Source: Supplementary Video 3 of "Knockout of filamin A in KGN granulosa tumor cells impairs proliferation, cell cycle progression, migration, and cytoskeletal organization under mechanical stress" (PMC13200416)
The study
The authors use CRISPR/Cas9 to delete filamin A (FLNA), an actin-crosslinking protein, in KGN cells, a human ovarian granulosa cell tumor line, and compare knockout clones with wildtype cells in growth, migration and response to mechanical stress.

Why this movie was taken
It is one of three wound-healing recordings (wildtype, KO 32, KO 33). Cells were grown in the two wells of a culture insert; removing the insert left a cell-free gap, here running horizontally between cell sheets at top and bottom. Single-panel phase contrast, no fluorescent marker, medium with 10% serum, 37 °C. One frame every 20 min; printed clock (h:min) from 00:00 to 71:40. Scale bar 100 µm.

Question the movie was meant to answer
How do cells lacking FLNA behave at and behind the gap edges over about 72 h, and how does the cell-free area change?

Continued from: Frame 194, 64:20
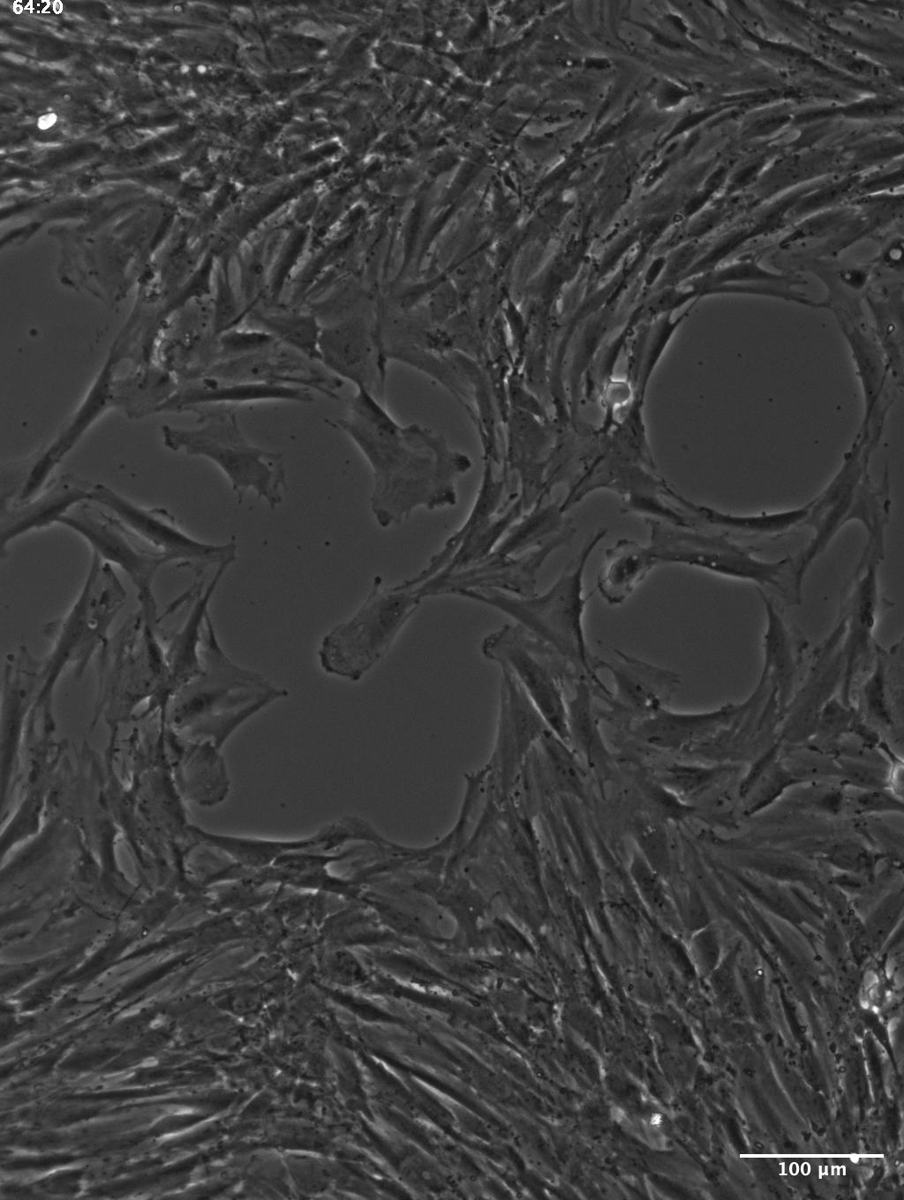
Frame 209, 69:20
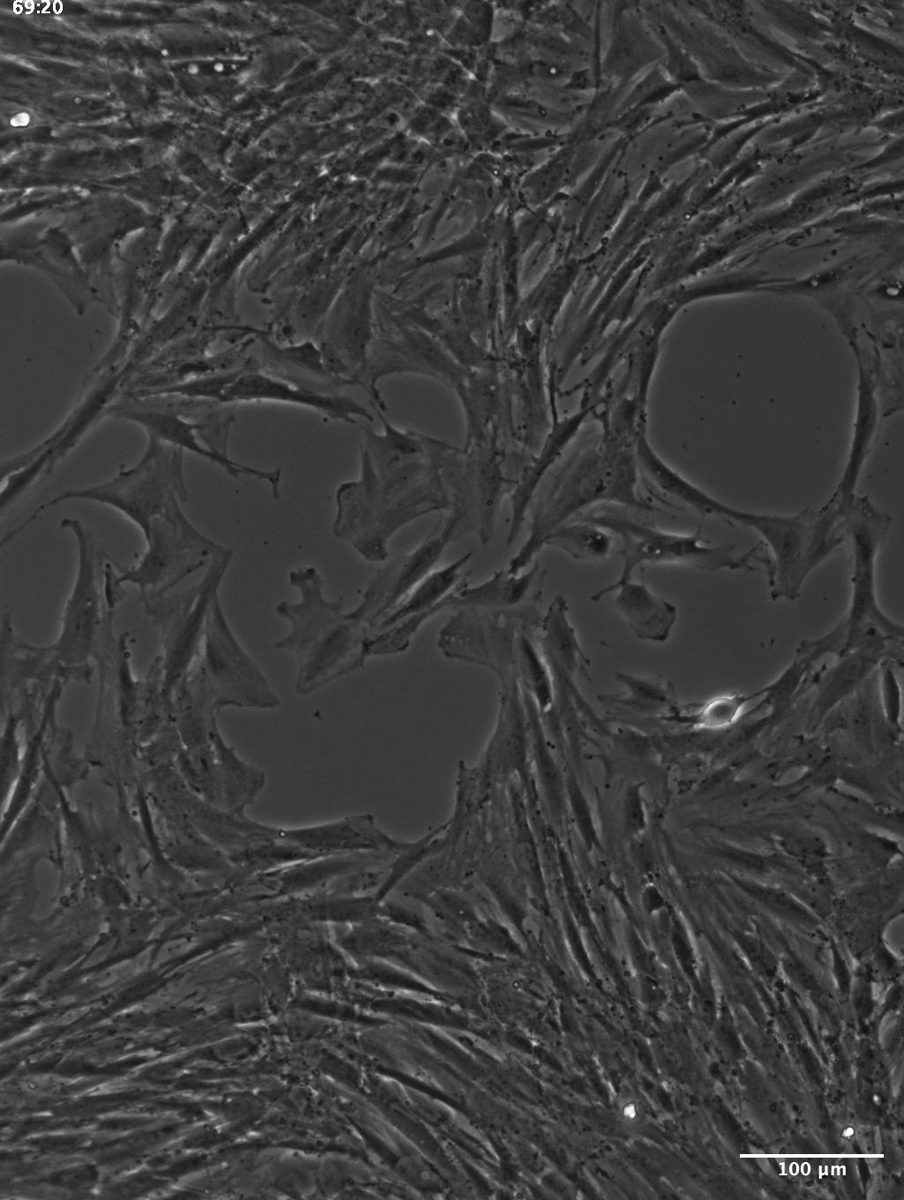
The remaining gap closes mainly by neighbouring protrusions joining. The upper-left lobe, hanging on its narrow neck at 64:20, meets the central finger's flank by about 67:40 and encloses a small pocket, so the strained neck held. Below, the lower-edge fan spreads against the finger's underside and broadens the newer bridge. The finger's free lobe draws its body up and gains roughly 30 µm, ending about 15-20 µm from the lower-left column. The third escapee elongates until its rear lies at or touching the upper-left finger, so this escape too is probably reversible.

Links also fail. The newer hole's right wall opens between 66:00 and 67:40, merging it with the slit beside it, so that hole widens. Its earlier rounded rim cell is replaced by two bodies, one crawling into the hole, which strengthens the case for mitosis. A lower-rim cell rounds on retraction fibres by 69:20, probably entering division.

The smooth upper hole barely changes: its stretched rim cells extend no obvious lamellipodia, and any cable there still fails to close it.

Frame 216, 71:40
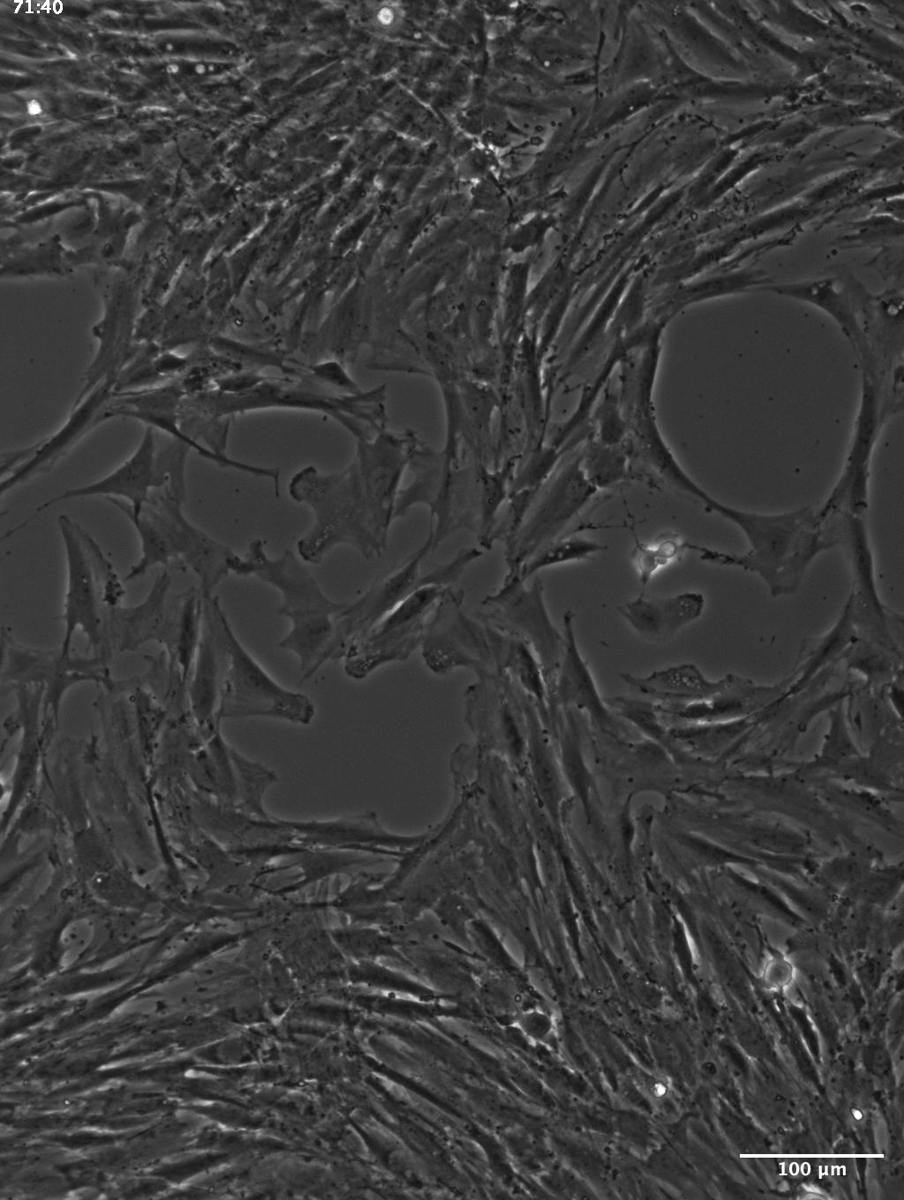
The cells end the recording by joining fronts and dividing, leaving the wound as separate holes rather than a closed sheet. The central finger's free lobe throws out a ruffled arm that advances about 45 µm and reaches the apex of the lower-left column by 71:40, apparently starting another bridge that splits the remaining gap. Below, a column cell pushes its ruffled tip about 25 µm inward.

The lower-rim cell confirms its division: it is two-lobed by 69:40, two-bodied by 70:00, and by 71:20 elongated bodies lie along the rim behind a ruffled lamella. Across that hole, a strand cell rounds by 71:00-71:20 and looks lobed or paired at 71:40, probably dividing, while thin fibres keep it anchored. Cells also round within the lower sheet, their fate unresolved.

The smooth upper hole changes little, so tension on its rim, if present, is still not closing it quickly. Probable filamin-A-deficient cells can thus protrude, adhere and divide, but about 17% of the original gap is still open, whereas the companion wildtype field was essentially closed by about 53 h.

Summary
Wound closure here combines actin-driven crawling at the edges, traction between attached neighbours and cell division. The two KGN sheets faced a roughly 540 µm gap and spent their first hours re-attaching. By 05:20 edge cells were extending fans, and by 16:20 leaders projected from both borders while the border between them moved little. Leaders repeatedly divided at the front: the first lower leader at 10:00, the central upper leader at 23:40, the upper-right at 38:40 and the upper-left at 44:40, with the fronts re-spreading soon afterwards. One lower cell broke free by 15:00 and another by 27:00. Followers lined up behind tethered leaders, building the fingers that carried most of the advance by 30:20. Both escapees divided in the gap (30:40 and 34:20). The second one's daughters and the upper-right finger made the first bridge at 41:00-43:20; the central finger's tip cell made a second at 54:20-57:40. The first bridge lost its original strand at about 52:20, but a flanking cell held the span. After 58:20, protrusions joined and split the space into separate holes. Ruffling edges generally filled fastest, while a large smooth-rimmed hole nearly stalled. At 71:40 the sheets were extensively linked but closure was incomplete.

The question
If these are KO 33 cells, cells without FLNA still polarise, protrude, adhere, divide and migrate collectively (16:20, 43:20). Behind the edges, the cells remain a largely continuous sheet, dividing and aligning into streams; at the edges they form fingers, occasional escapees and bridges. The measured cell-free area falls to 83% at 16:20, 69% at 30:20, 49% at 43:20, 29% at 58:20 and 17% at 71:40, ending as separate holes. In the companion recordings the wildtype field falls to about 17% by 43:20 and is essentially closed by 53:20, while KO 32 resembles this one (about 49% at 43:20, 12% at 71:40). All three are similar early (roughly 80% at 16:20), and the difference widens after about 24 h. Closure is thus slower in both knockout fields, but with one field each this is not proof of an FLNA effect. Division also fills space, so closure does not measure migration alone. In HT1080 cells, losing FLNa alone hardly affected migration, probably because FLNb compensates (PMC2773003), so FLNb levels here matter.

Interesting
1. The smooth, rounded upper-right hole loses only about 15% of its area between 58:20 and 71:40, whereas the wildtype field's last openings, of similar total area and with protruding rim cells, fill in about 5 h. The rim here may be under tension yet unable to constrict, or simply lack lamellipodia. The stall is clear; the cause is uncertain. Image F-actin and phospho-myosin, cut the rim with a laser, and compare wildtype holes of equal size.

2. Three lower-sheet leaders broke away after their tails thinned, and an upper-left finger cell probably did at about 51:00. At least two of the lower lineages regained contact with a sheet, and the third probably did. Front traction may outpace rear release or cell-cell adhesion. Wildtype leaders also break away by about 15:00, so escape itself is not specific to FLNA loss. Count escapes across genotypes, restore FLNA, and image cadherin and paxillin.

3. Dividing front cells round on retraction fibres, and the upper-left leader's daughters re-spread roughly along their mother's axis (44:20-46:00). Cells also divide while slung on a bridge or finger (53:20). Retained adhesions may store direction through mitosis, as retraction fibres do in other cultured cells (PMC7614879). The leader divisions are clear, the memory tentative. Track spindle and daughter angles, cut the fibres, and block division to measure its contribution to closure.

